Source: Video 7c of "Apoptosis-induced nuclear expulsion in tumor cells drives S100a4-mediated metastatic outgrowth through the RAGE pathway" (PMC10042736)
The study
The authors induce cell death in cultured cancer cells, follow their chromatin by time-lapse microscopy, and test the roles of Padi4 (a calcium-dependent enzyme that citrullinates histones) and of caspases.

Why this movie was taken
It is one of four matching movies of mouse 4T1 breast cancer cells, with or without Padi4 and with or without caspase-3 knockdown. This one shows Padi4-knockout cells with caspase-3 not knocked down. All were serum-starved and treated with navitoclax, a BCL-2 inhibitor used to induce apoptosis. Green is H2B-GFP, a histone tag marking chromatin. Single field, one channel. The printed clock runs from 00:00 to 48:00 over 241 frames, probably hours:minutes (about 12 min per frame), though the unit is not stated. Whether the drug was added exactly at 00:00 is not stated. Scale bar 50 µm.

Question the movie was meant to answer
In cells lacking Padi4 but with caspase-3 present, does the size, shape or brightness of the chromatin change during navitoclax treatment, and if so how and when?

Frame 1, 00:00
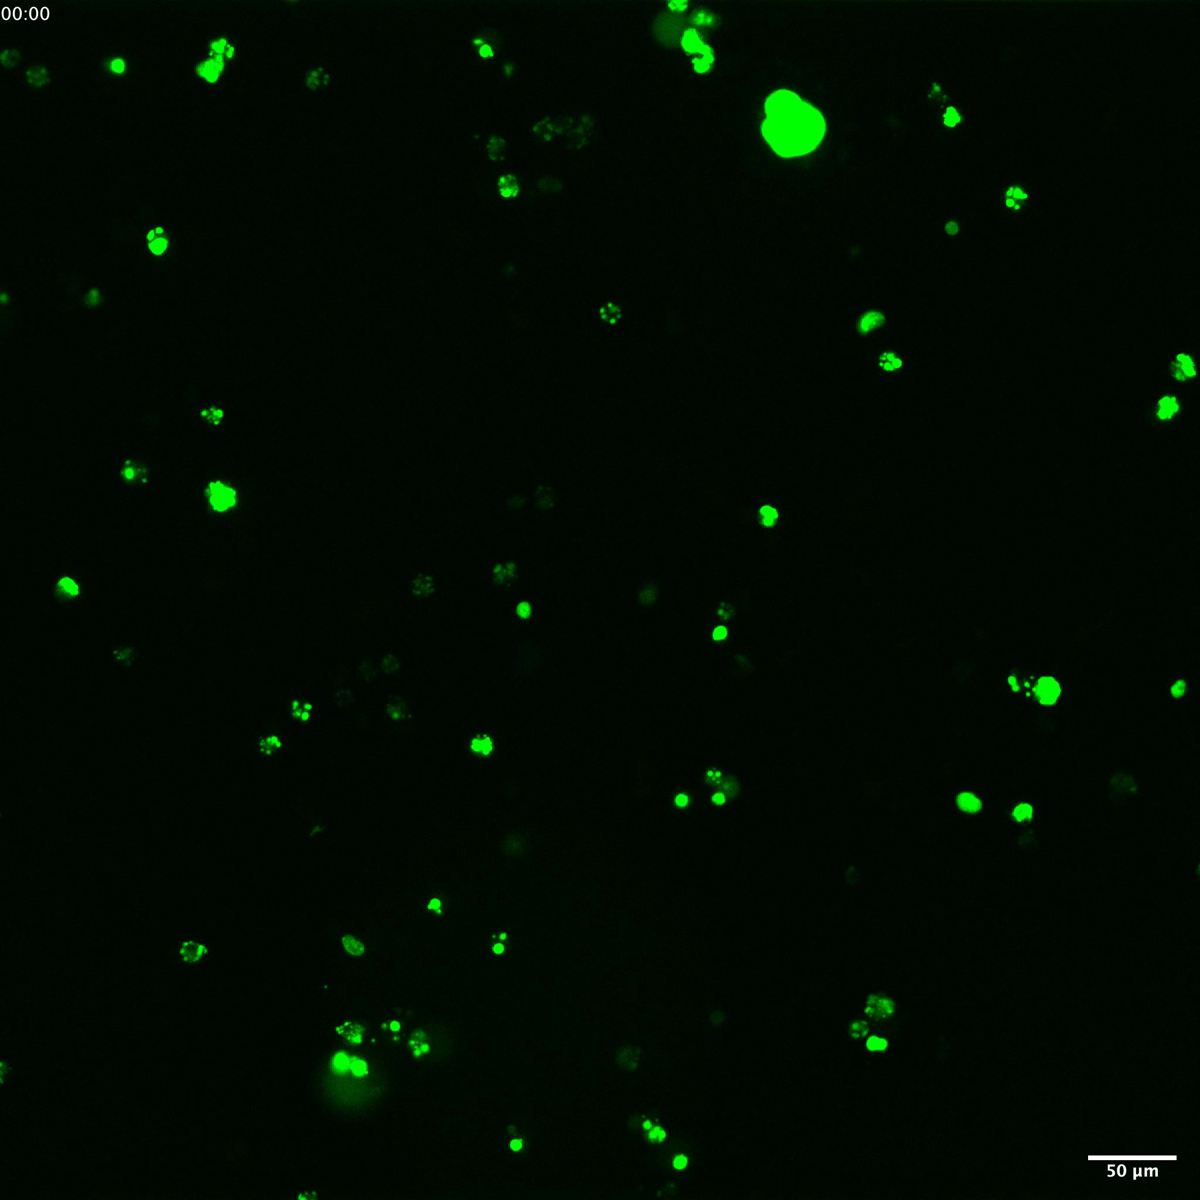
These are 4T1 breast cancer cells whose DNA is wrapped around histones that include H2B-GFP, so the signal shows how tightly chromatin is packed and how it is divided up. Navitoclax blocks BCL-2 and its relatives, notably BCL-xL. In other cells this frees BAX and BAK to permeabilize mitochondria, and the released cytochrome c leads to caspase-3 activation. Caspase-3 then unleashes the DNase CAD and cuts lamins and other nuclear proteins, so chromatin condenses and the nucleus breaks up. Padi4, when calcium rises, converts histone arginines to uncharged citrulline, which loosens histones' grip on DNA and can let chromatin swell. These cells lack Padi4 but keep caspase-3, so the movie tests whether dead, condensed chromatin can still expand without citrullination.

The image stamped 00:00 does not show how the cells began, because it is an exact copy of the one stamped 12:12. It therefore shows a late apoptotic state: chromatin packed into compact bright balls or split into clusters of round beads, each cluster about the width of one nucleus or less, as caspase-driven fragmentation would produce. Dim clusters may carry less H2B-GFP, have lost chromatin, or lie out of focus. One saturated mass about 40 µm across could be a giant nucleus or a clump of cells; its internal structure is unreadable.

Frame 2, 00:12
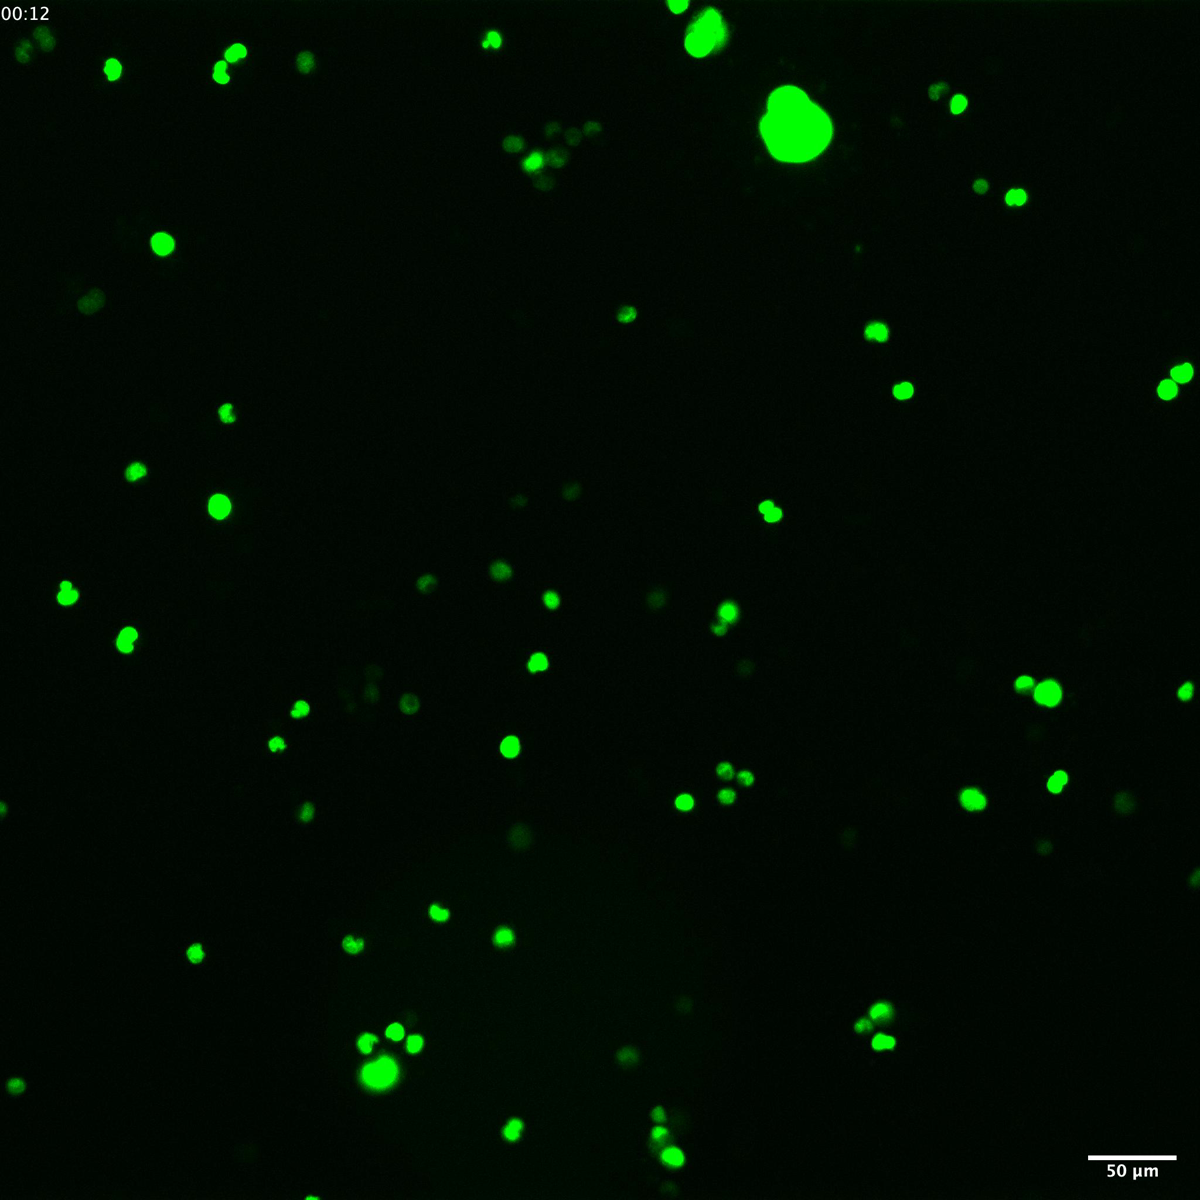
Most cells hold their chromatin in one smooth, rounded or notched two-lobed body, typically about 14 µm wide, as expected of intact or early-condensing nuclei. This is the first real view of the population, since the image stamped 00:00 repeats a late one, so no beads rejoined between the two. Almost no nucleus is split into separate pieces yet, which says caspase-driven fragmentation has not begun in most cells.

A few nuclei are not uniform: some are brighter on one side or carry a deep notch, as when chromatin starts to collapse against part of the nuclear envelope, although a nucleus that is simply lobed or tilted would look similar. Dimmer nuclei may contain less H2B-GFP or lie out of focus. Whether mitochondria have already been permeabilized cannot be seen with a histone marker. These smooth bodies are the baseline for judging later condensation or expansion without Padi4; many are already saturated, so further compaction will show as smaller size more than as higher brightness.

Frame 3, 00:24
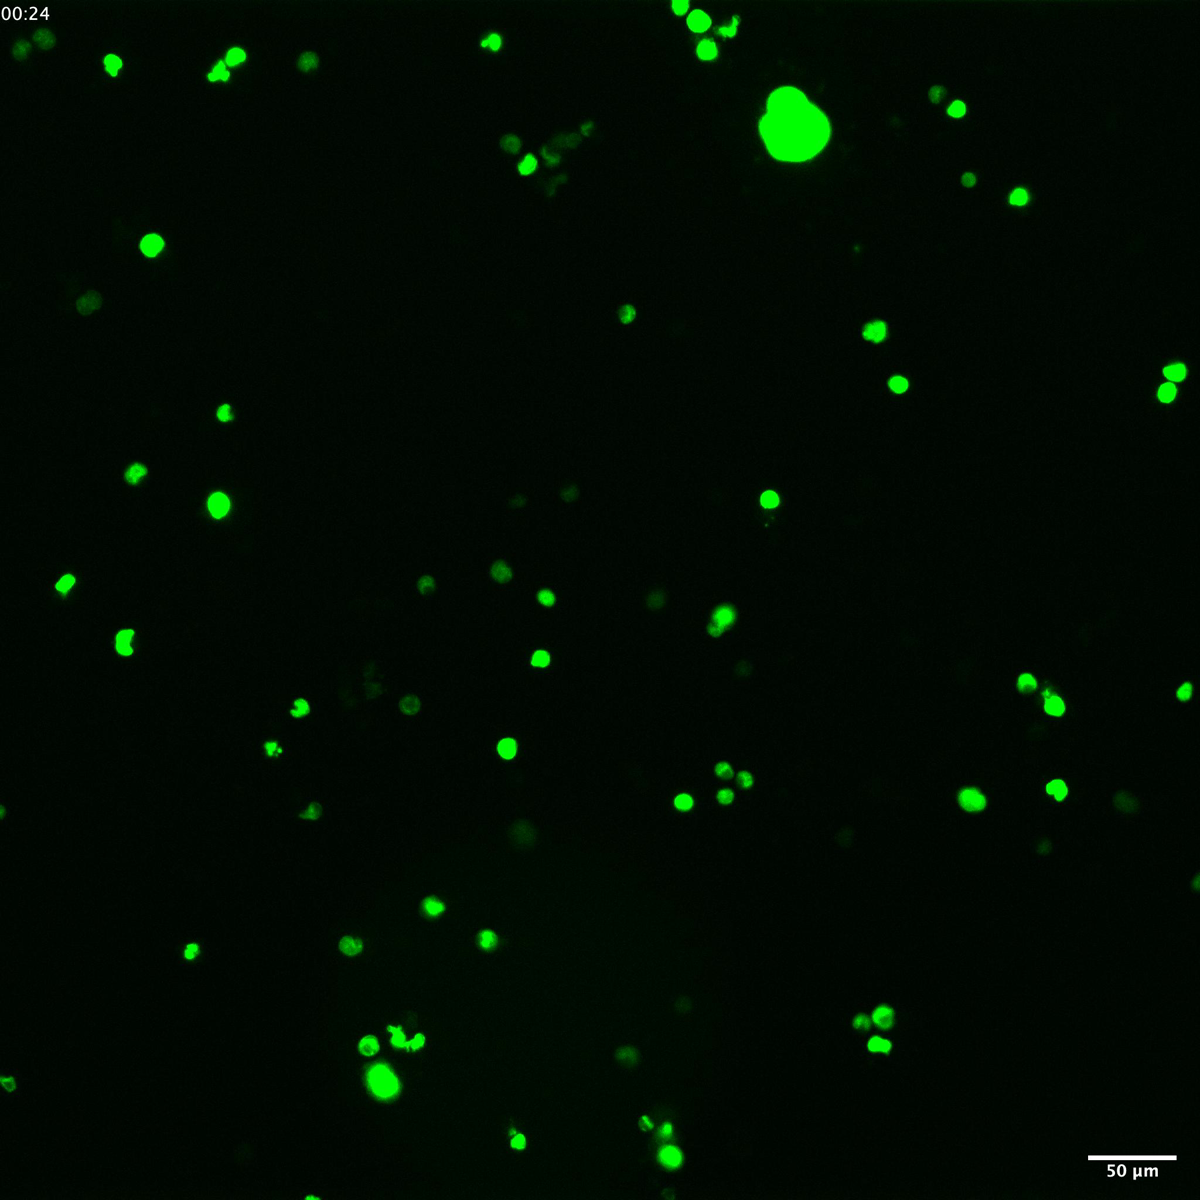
A minority of cells are now deforming or starting to break up their chromatin, while most nuclei keep their size and brightness. Beside the large bright nucleus at the lower left, two smooth round bodies have become jagged, lobed masses within 12 minutes. Elsewhere one nucleus has turned lumpy with a small bead beside it, and a few bright bodies have fine pieces next to them. This patchy timing suggests each cell commits to death on its own schedule. Caspase-3 probably drives it: in other cells it cleaves lamins and activates ROCK1, so actomyosin contraction and blebbing can tear a weakened nucleus.

Several two-lobed nuclei now look round; rotation of loosely attached cells could explain that as well as real reshaping. No widespread swelling or dimming is visible, so there is no sign yet of chromatin expansion without Padi4.

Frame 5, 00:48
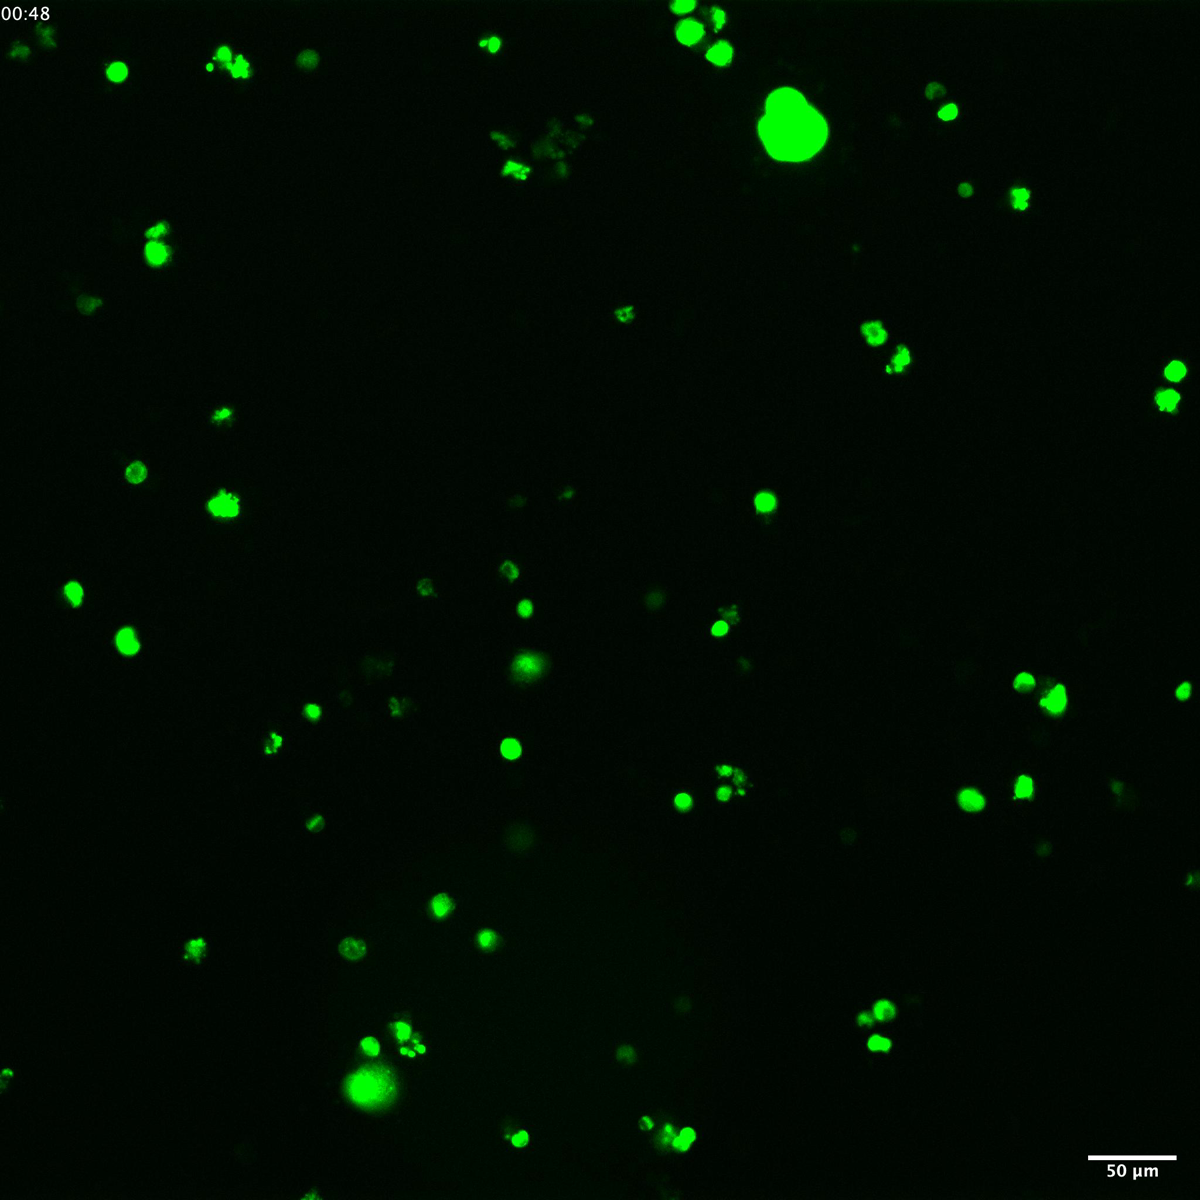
Nuclear breakup is spreading through the population, still cell by cell. Among bright nuclei that were smooth at 00:24, several have become knobbly bodies or clusters of beads: one on the left shed small edge pieces by 00:36 and was ragged by 00:48, and in a group of three near the centre at least one has split up. The step takes 12 to 24 minutes, which fits caspase-3 cutting lamins while contraction pulls the weakened nucleus apart, though neither is measured here. Other nuclei stay smooth, probably not yet committed.

Two cells do something different. The large bright nucleus at the lower left gains a speckled halo between 00:24 and 00:36, reaching roughly 30 µm across around a dense core. A compact nucleus near the centre becomes lobed, then a diffuse cloud. Chromatin may be spreading without Padi4, or a ruptured nucleus may be leaking chromatin or H2B-GFP; these cells lifting out of focus is also possible. Expansion is not yet widespread.

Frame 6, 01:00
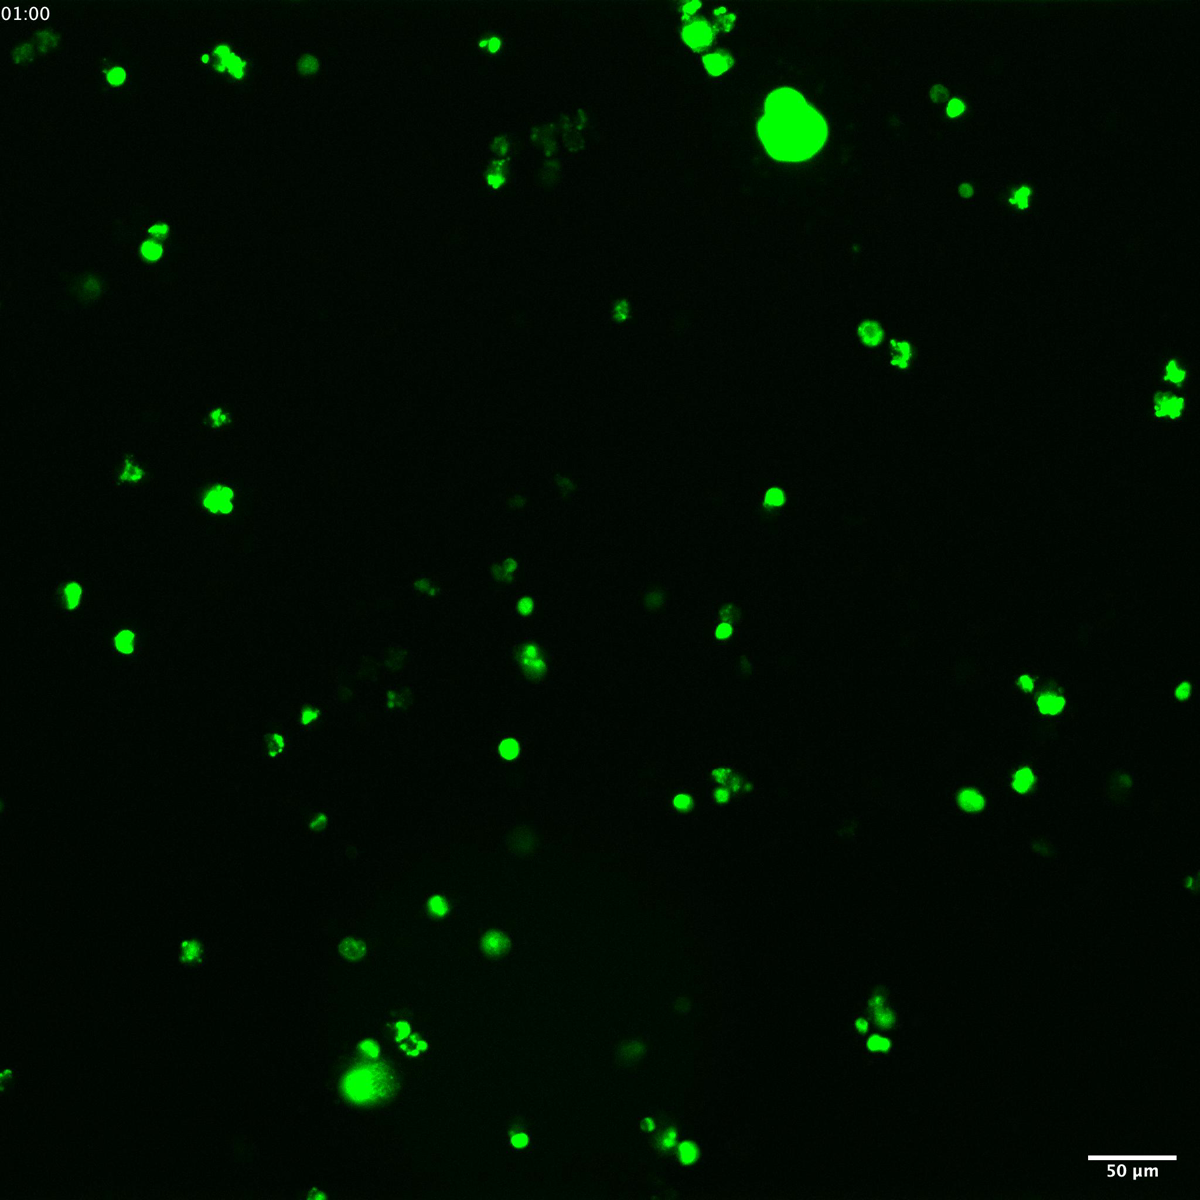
Caspase-type nuclear breakup is reaching more cells, and some appear to pass through a ring stage first. On the left, a nucleus with chromatin packed around its rim at 00:48 is now a ragged cluster of pieces, and two dim, ring-like nuclei nearer the centre have split into beads. In other cells, chromatin collapses against the nuclear envelope before it fragments, so these rims probably marked cells already committed to death. At the right edge, a smooth round nucleus has become lobed. The knobbly nucleus on the left has instead rounded into several smooth lobes, so its pieces are still rearranging.

The diffuse cloud near the centre now contains distinct bright beads in a haze, so my reading of possible spreading there is weakened; defocus or rotation probably contributed. The large lower-left nucleus keeps its speckled halo, now mostly on one side of the core, but it is no wider. One smaller nucleus above it looks broader and dimmer, which could be swelling or defocus. Sustained expansion without Padi4 is still unproven.

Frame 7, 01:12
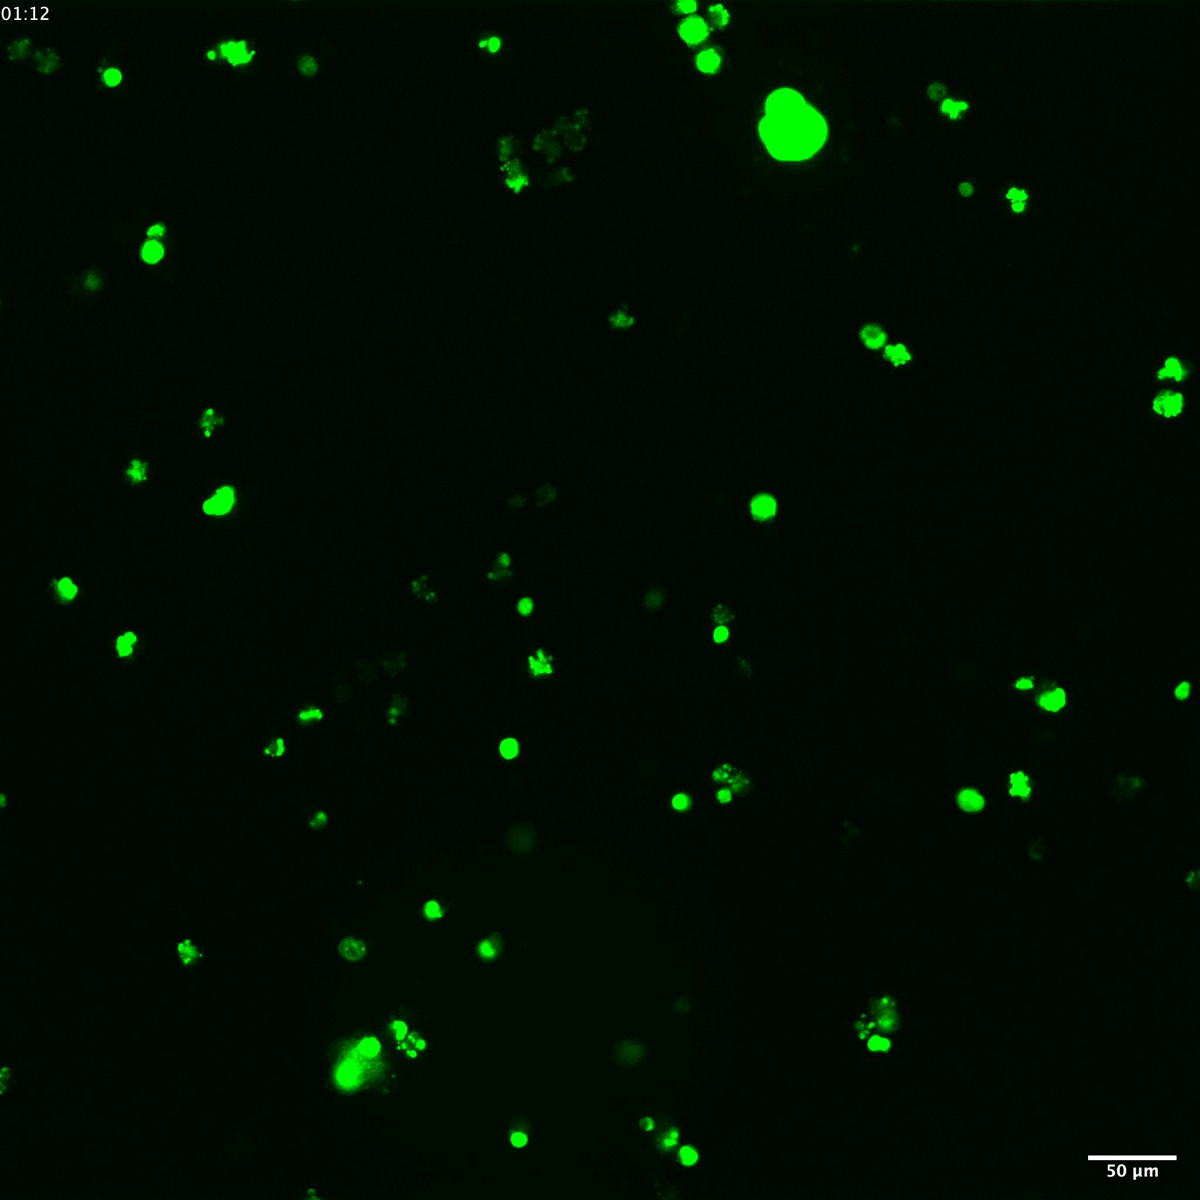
Apoptotic nuclear breakup continues cell by cell, and two candidates for chromatin expansion now look weaker. The hazy nucleus near the centre has become a sharp, ragged cluster of beads no wider than the earlier cloud, so it was fragmenting, probably partly out of focus, rather than spreading. The broad, dim nucleus above the large lower-left cell is now a smaller bright body with a faint cap, the opposite of sustained swelling.

Elsewhere, a compact nucleus at the upper right has become three-lobed, a smooth one at the right is knobbly, and a small body in the lower-right group has split into beads. Caspase-3 probably drives these steps. Conversely, the lobed nucleus on the left looks smoother, and one right of centre is rounder and wider; rotation, refocusing or brief swelling could explain these.

The large lower-left cell keeps its halo, but its dense core is narrower and shifted, with a few specks outside. Leakage or redistribution of chromatin remains possible there.

